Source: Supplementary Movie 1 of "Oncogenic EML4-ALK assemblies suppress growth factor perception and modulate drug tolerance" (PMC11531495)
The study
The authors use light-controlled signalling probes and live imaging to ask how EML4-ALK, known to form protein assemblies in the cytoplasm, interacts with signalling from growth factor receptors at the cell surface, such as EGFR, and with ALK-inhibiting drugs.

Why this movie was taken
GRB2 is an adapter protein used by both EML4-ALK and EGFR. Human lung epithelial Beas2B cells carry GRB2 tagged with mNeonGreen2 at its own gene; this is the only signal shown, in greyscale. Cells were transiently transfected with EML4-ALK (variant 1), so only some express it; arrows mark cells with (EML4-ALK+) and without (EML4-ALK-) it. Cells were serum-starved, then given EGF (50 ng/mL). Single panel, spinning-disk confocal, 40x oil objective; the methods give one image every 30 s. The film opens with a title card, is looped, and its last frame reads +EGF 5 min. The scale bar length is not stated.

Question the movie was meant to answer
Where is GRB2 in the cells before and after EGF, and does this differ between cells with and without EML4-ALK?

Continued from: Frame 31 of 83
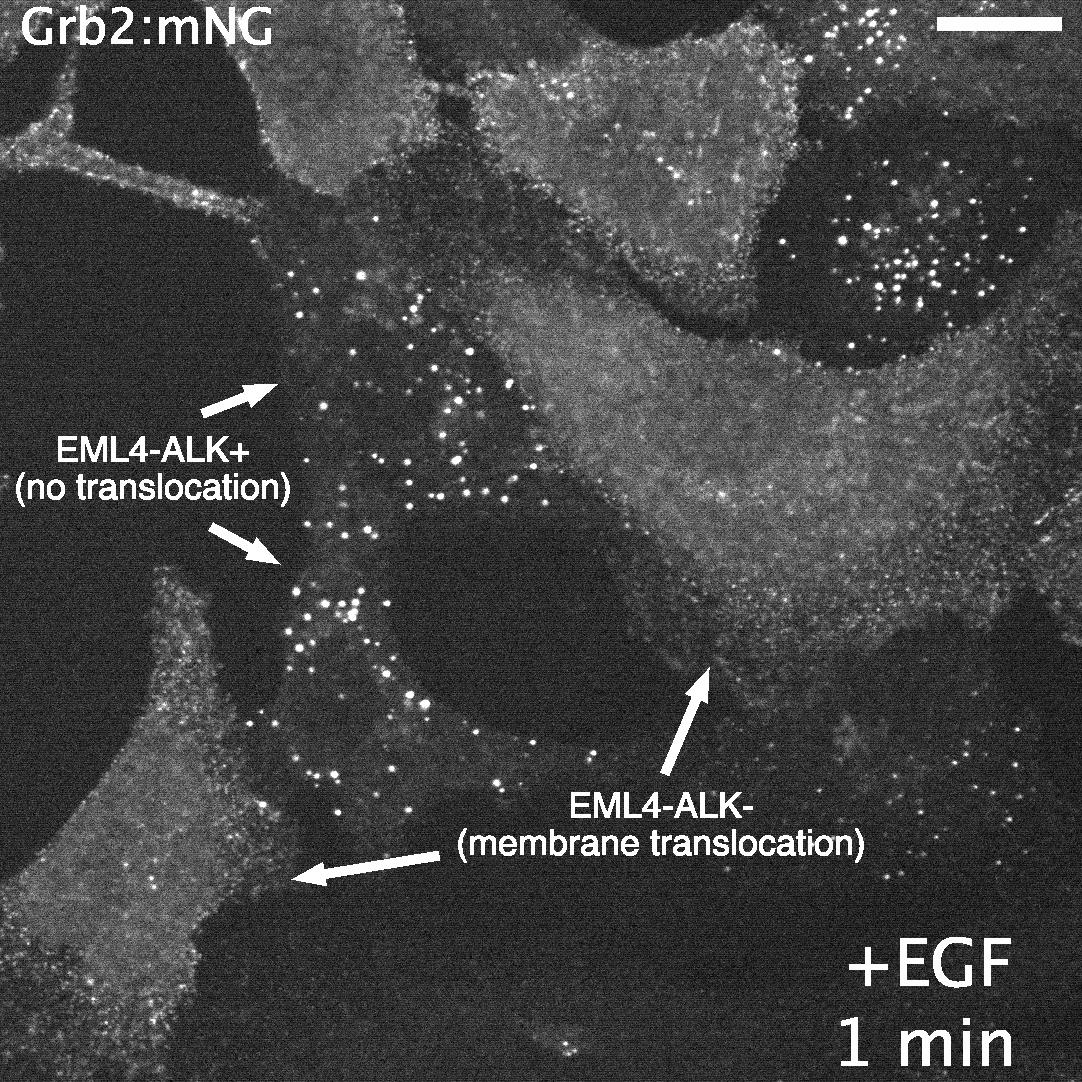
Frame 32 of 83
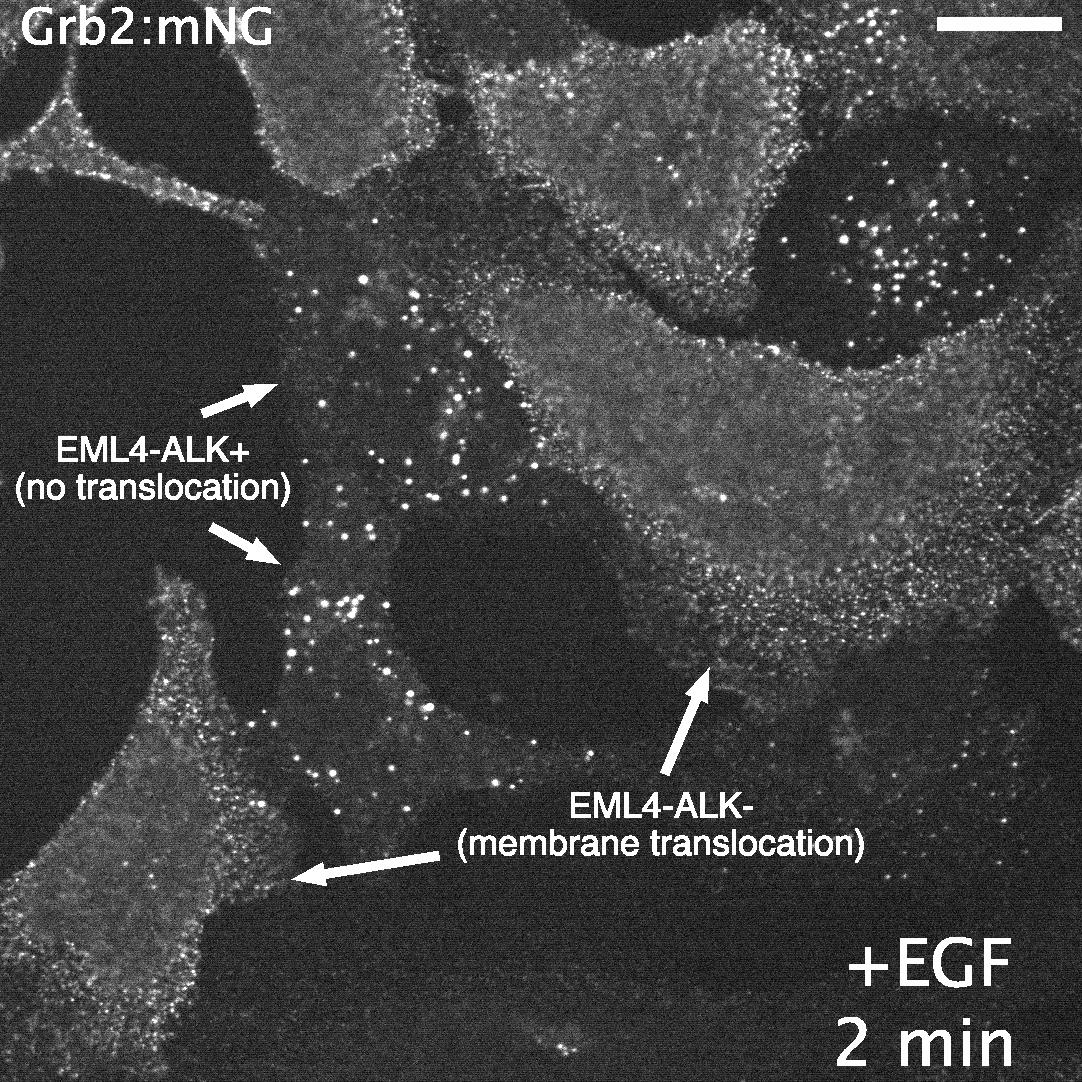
This is again the replayed step from 1 to 2 min, so it adds no new response, but it shows how GRB2 docking builds. In the cells without EML4-ALK, the many faint specks of 1 min give way to brighter, more discrete spots along the margins and skirts. Individual sites therefore probably gain GRB2, as more tails in a receptor cluster become phosphorylated or as receptors gather into coated pits, where EGF is known to bring GRB2 in other epithelial cells [PMC11188102]; spots too faint to see earlier would also add to the count. The cytosol of the large marked cell dims by a sixth to a third and its nucleus by about a twelfth, consistent with its free pool supplying them, with a lower focal plane probably exaggerating the cytosolic loss.

Location also matters. Spots line the large cell's edge directly beside the unmarked puncta-rich cell, whose puncta keep nearly the same pattern with no fine speckling between them. EGF clearly reaches this border, so poor ligand access is an unlikely reason for that cell's silence. Scarce free GRB2 or weaker EGFR activation remain possible.

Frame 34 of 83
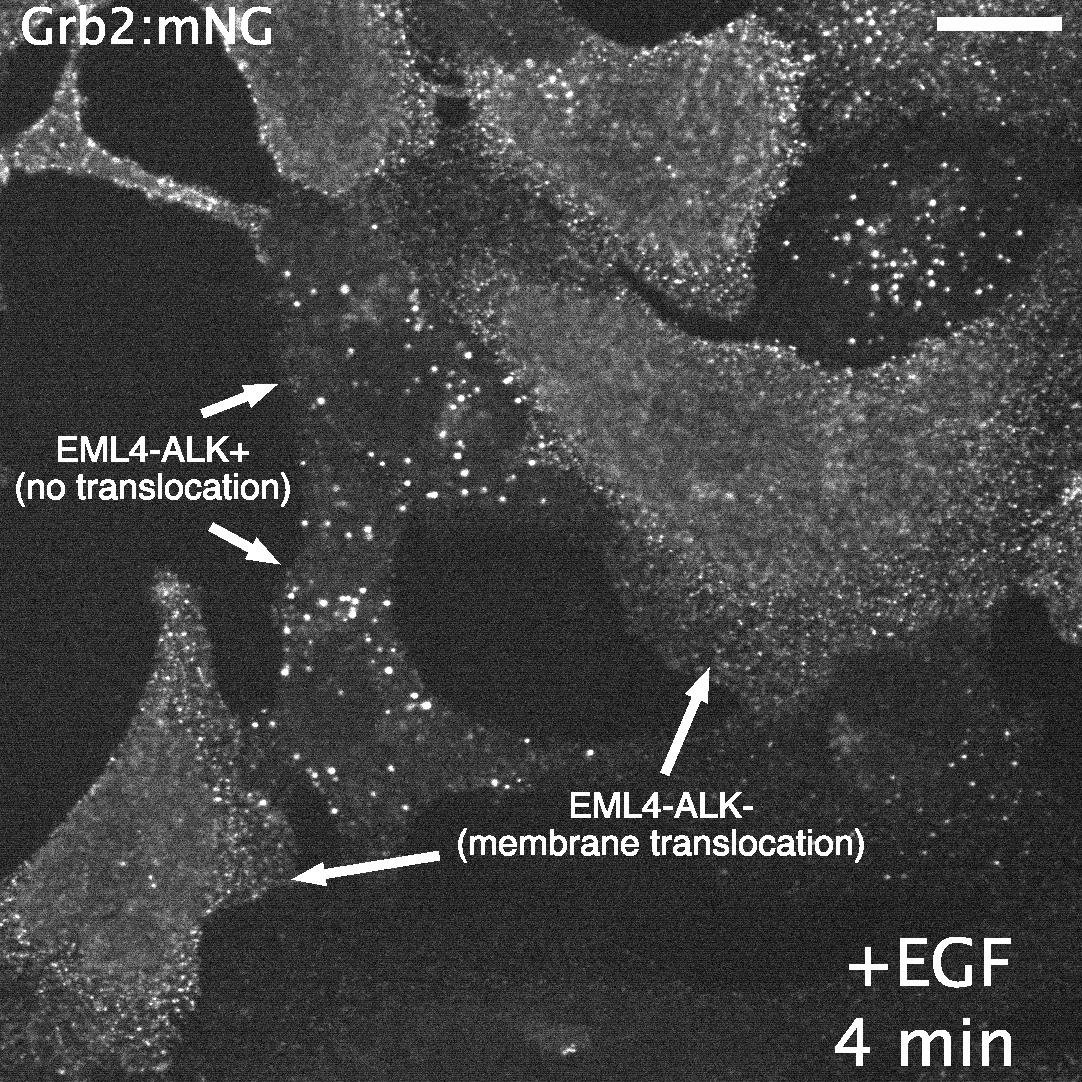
This replayed stretch from 2 to 4 min adds no new response, but it shows that GRB2 docking is sustained as a population while its sites keep rearranging. On the large EML4-ALK- cell's skirt the spots are nearly as numerous at 4 min as at 2 min, with contrast about a tenth lower, yet their pattern at one time point only weakly predicts the next. The large puncta of the EML4-ALK+ cells match from minute to minute much better. The fine spots must therefore move, form or disperse within a minute, as receptor clusters, coated pits or early vesicles would; these steps are too coarse to tell which.

A larger interior spot beside the large cell's nucleus fades between 3 and 4 min while cytosolic haze spreads over the inner skirt. EGF causes ruffling in other cells such as HeLa [PMC3160312], so a local shape change is possible, as is a small focus shift or movement of that one vesicle.

The smaller marked cell and the diffuse neighbours keep bright peripheral spots. In the EML4-ALK+ cells, GRB2 remains in puncta that shift only slightly, and still no edge band forms.

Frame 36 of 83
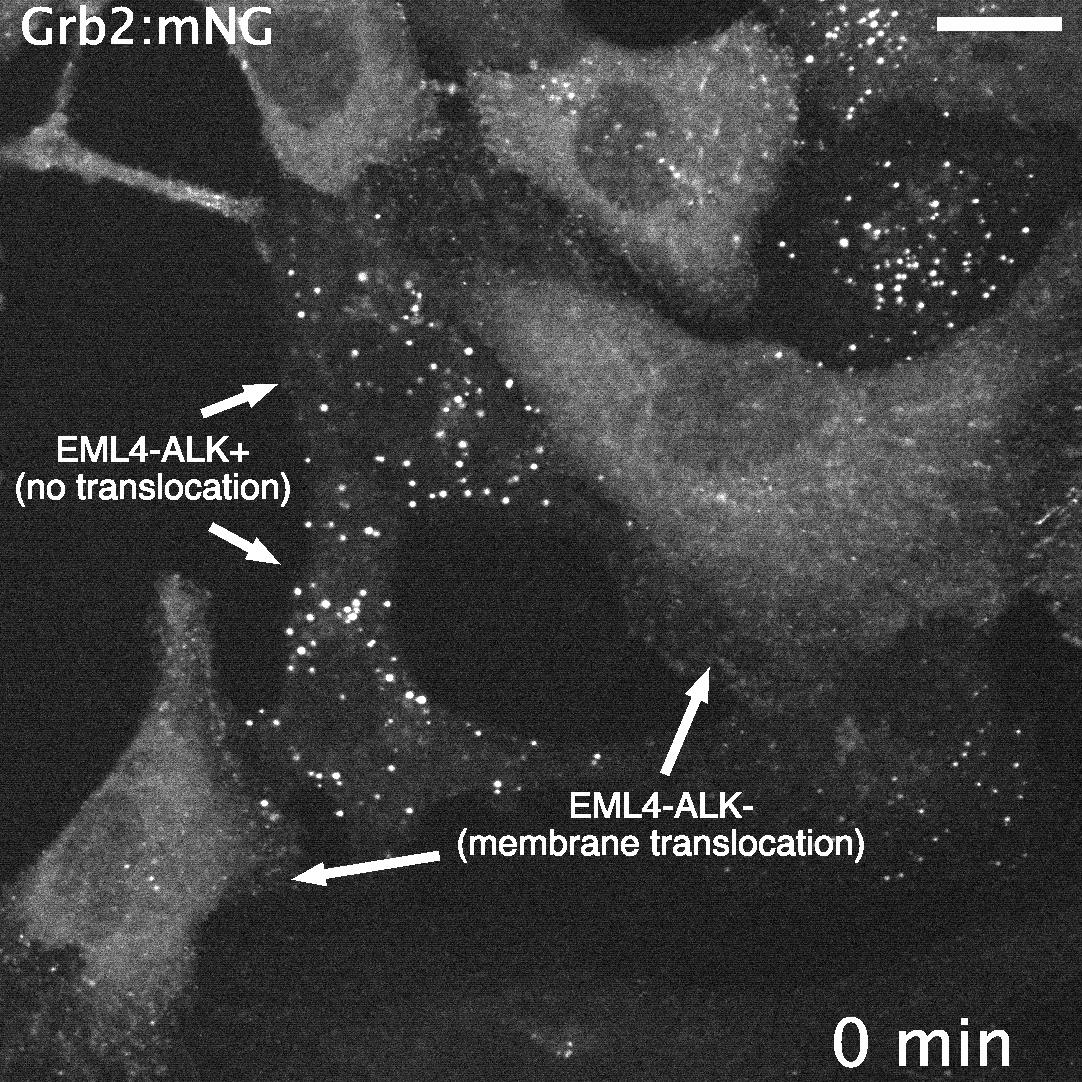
GRB2 docking holds from 4 to 5 min in the cells without EML4-ALK, and the return to smooth cytoplasm is only the loop back to 0 min. In the large marked cell the nucleus is distinct again at 5 min, much as at 0 min, yet the fine edge spots remain, so they reflect docking rather than a particular focal plane. They are somewhat dimmer than at 4 min, as expected if the optical section has risen above the flat skirt.

An unmarked area at the field's upper corner suggests that having assemblies need not abolish docking. It shows large puncta over some diffuse GRB2 at 0 min, and many fine spots by 4 to 5 min. Its response also lags: it has almost no new fine spots at 1 min, when its diffuse neighbours already do, and fills with them from 2 to 3 min onward. One cell with some free GRB2 left could respond late and still keep its puncta, though overlapping cells would look the same. The neighbouring cell, with puncta on a dark cytosol, gains no such spots, which fits a response limited by free GRB2.

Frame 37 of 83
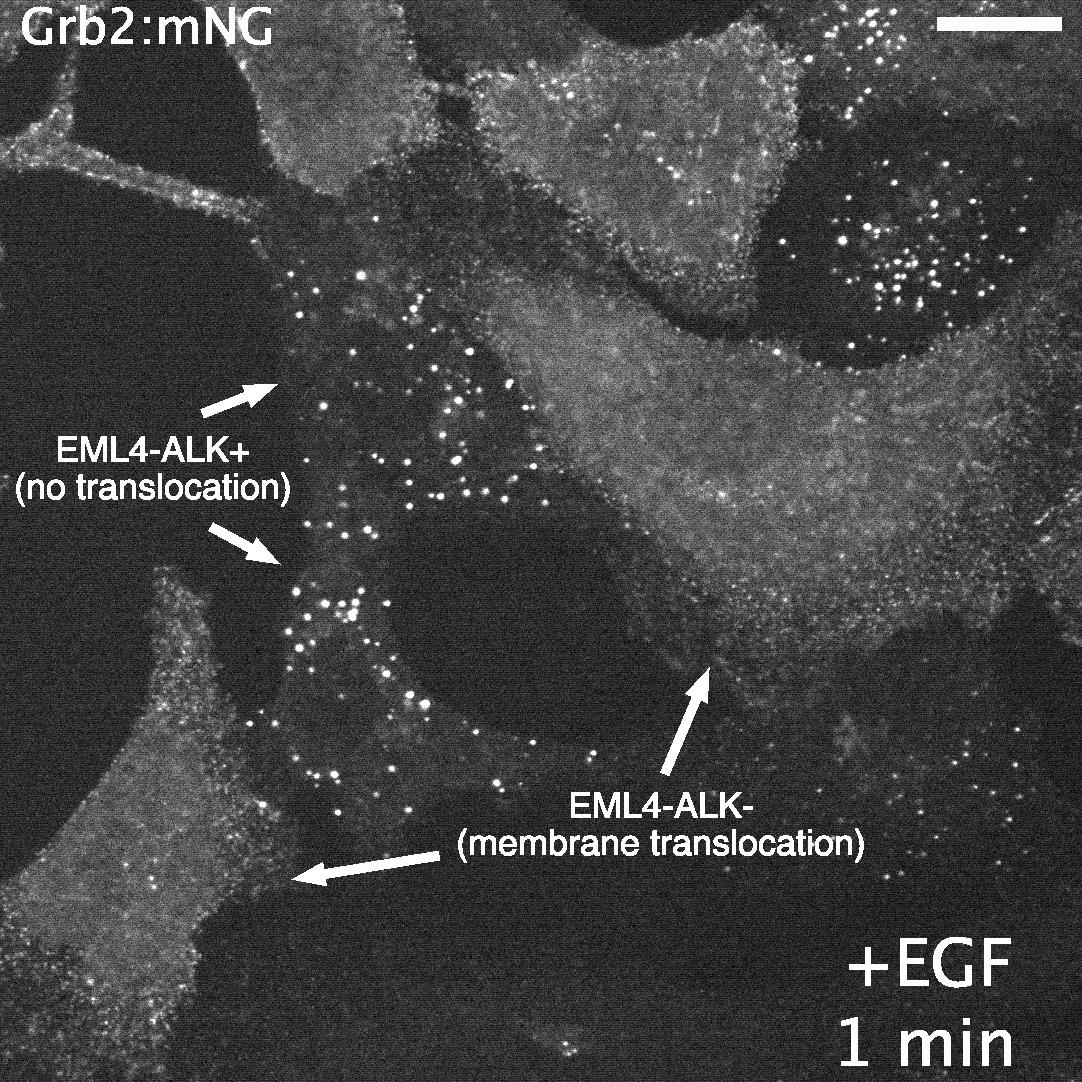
This is the first minute replayed once more, so it is the same EGF response and not a second one. Within it, GRB2 in the cells without EML4-ALK docks nearly everywhere that thin membrane is visible: along margins, across the large marked cell's skirt, and along a narrow process from an unmarked diffuse cell. Such breadth fits EGF reaching the whole exposed surface and diffuse GRB2 being captured locally. A protein this small should cross a cell within seconds, so ligand arrival and receptor phosphorylation probably set the pace, although one-minute steps cannot show the order.

Nuclear contrast fades in several diffuse cells together, consistent with a plane nearer the basal membrane, which would make docking there easier to see. In the EML4-ALK+ cells and the dim puncta-rich cell beside the skirt, existing puncta stay sharp and in place with no comparable fine speckling, so their GRB2 remains mostly at assemblies.

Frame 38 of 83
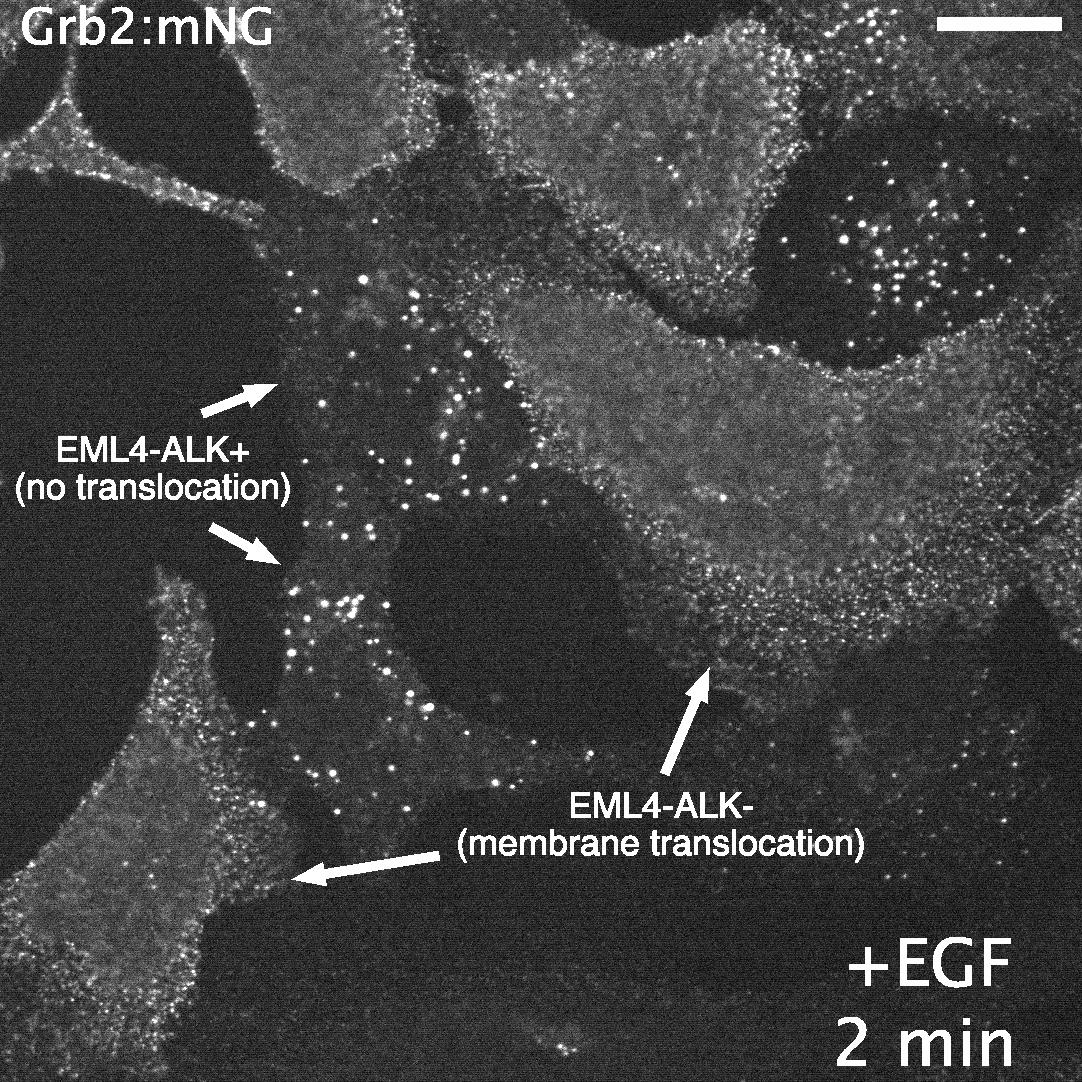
This replayed step from 1 to 2 min is the same response, with GRB2 docking still strengthening in the cells without EML4-ALK. GRB2 gathers in discrete spots along both facing borders of the large marked cell and its diffuse neighbour, as well as along free edges, so responsive EGFR is probably present on both kinds of membrane. The separate spots suggest receptor clusters or coated pits, although sparse docking between them would be hard to see against the cytosol. Three larger spots inside the diffuse neighbour keep their arrangement while its rim changes, which supports a separate, EGF-independent origin for them.

The large cell also borders the upper marked EML4-ALK+ cell. Its side gains fine GRB2 spots, whereas the adjacent puncta persist in nearly the same arrangement without a comparable band around them. EGF therefore probably reaches both cells, and the difference lies within them: less free GRB2, weaker receptor activation, or both.

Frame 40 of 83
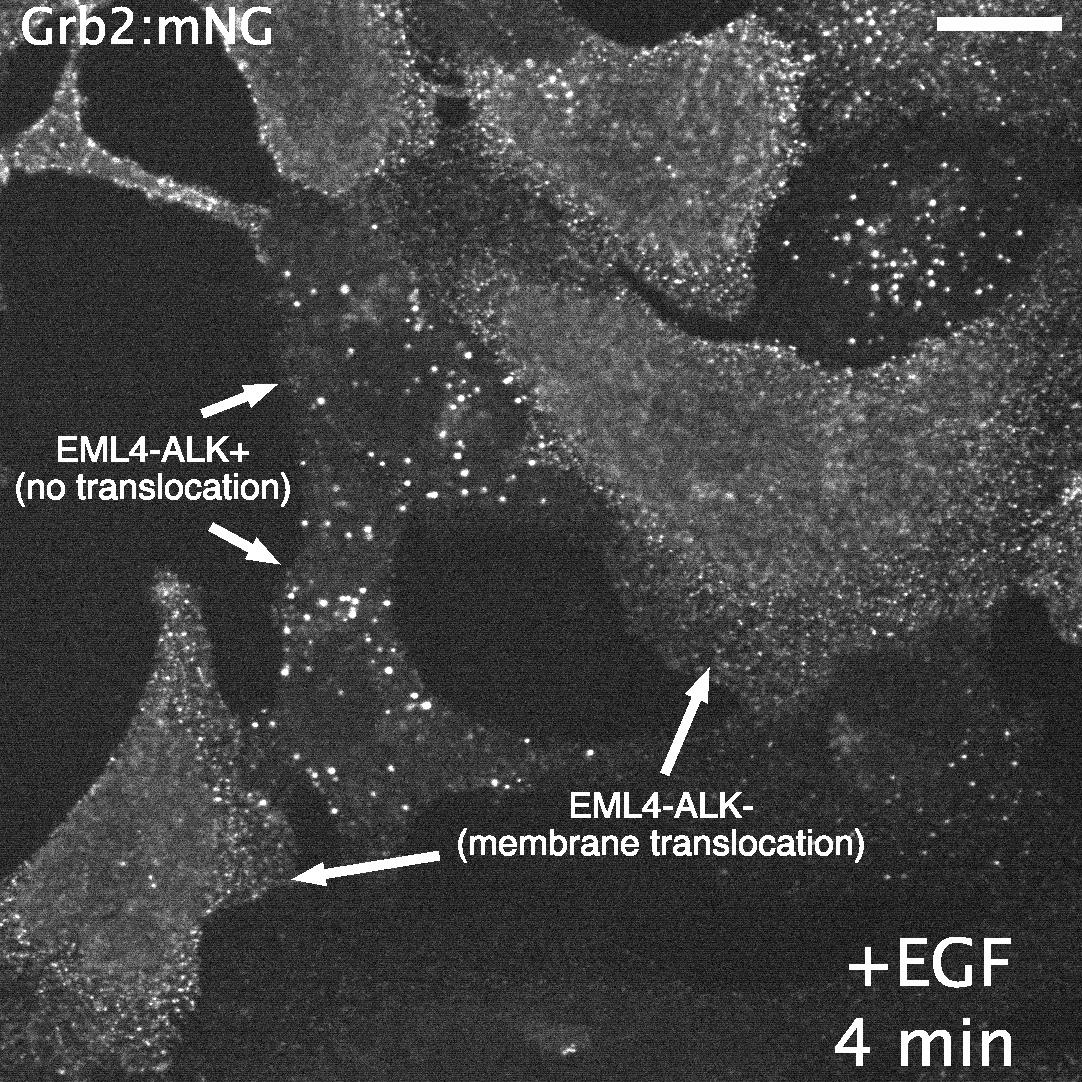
This is the replayed 2 to 4 min stretch, so it shows no new response, and it gives no clear sign that GRB2 docking sites in the cells without EML4-ALK mature into larger structures. In the smaller marked cell, the spots along its narrow process stay about as numerous and as wide from 2 to 4 min, and the upper diffuse neighbour's lower tip keeps distinct, bright ones. Formation and loss of docking sites are therefore roughly balanced. Active EGFR may already be entering small endosomes that retain GRB2, but structures near the resolution limit would look the same before and after internalisation, and no inward movement can be followed at one-minute steps.

A diffuse cell bordering the large marked cell builds a bright GRB2 patch at its margin by 3 to 4 min, where a few bright foci lay before EGF. It may be a ruffle with dense receptor or simply folded membrane.

In the EML4-ALK+ cells, GRB2 puncta change only modestly in brightness and position, with no comparable edge band. The lower one extends a small lobe by 4 min that carries only a few weak specks, so any docking there is slight.

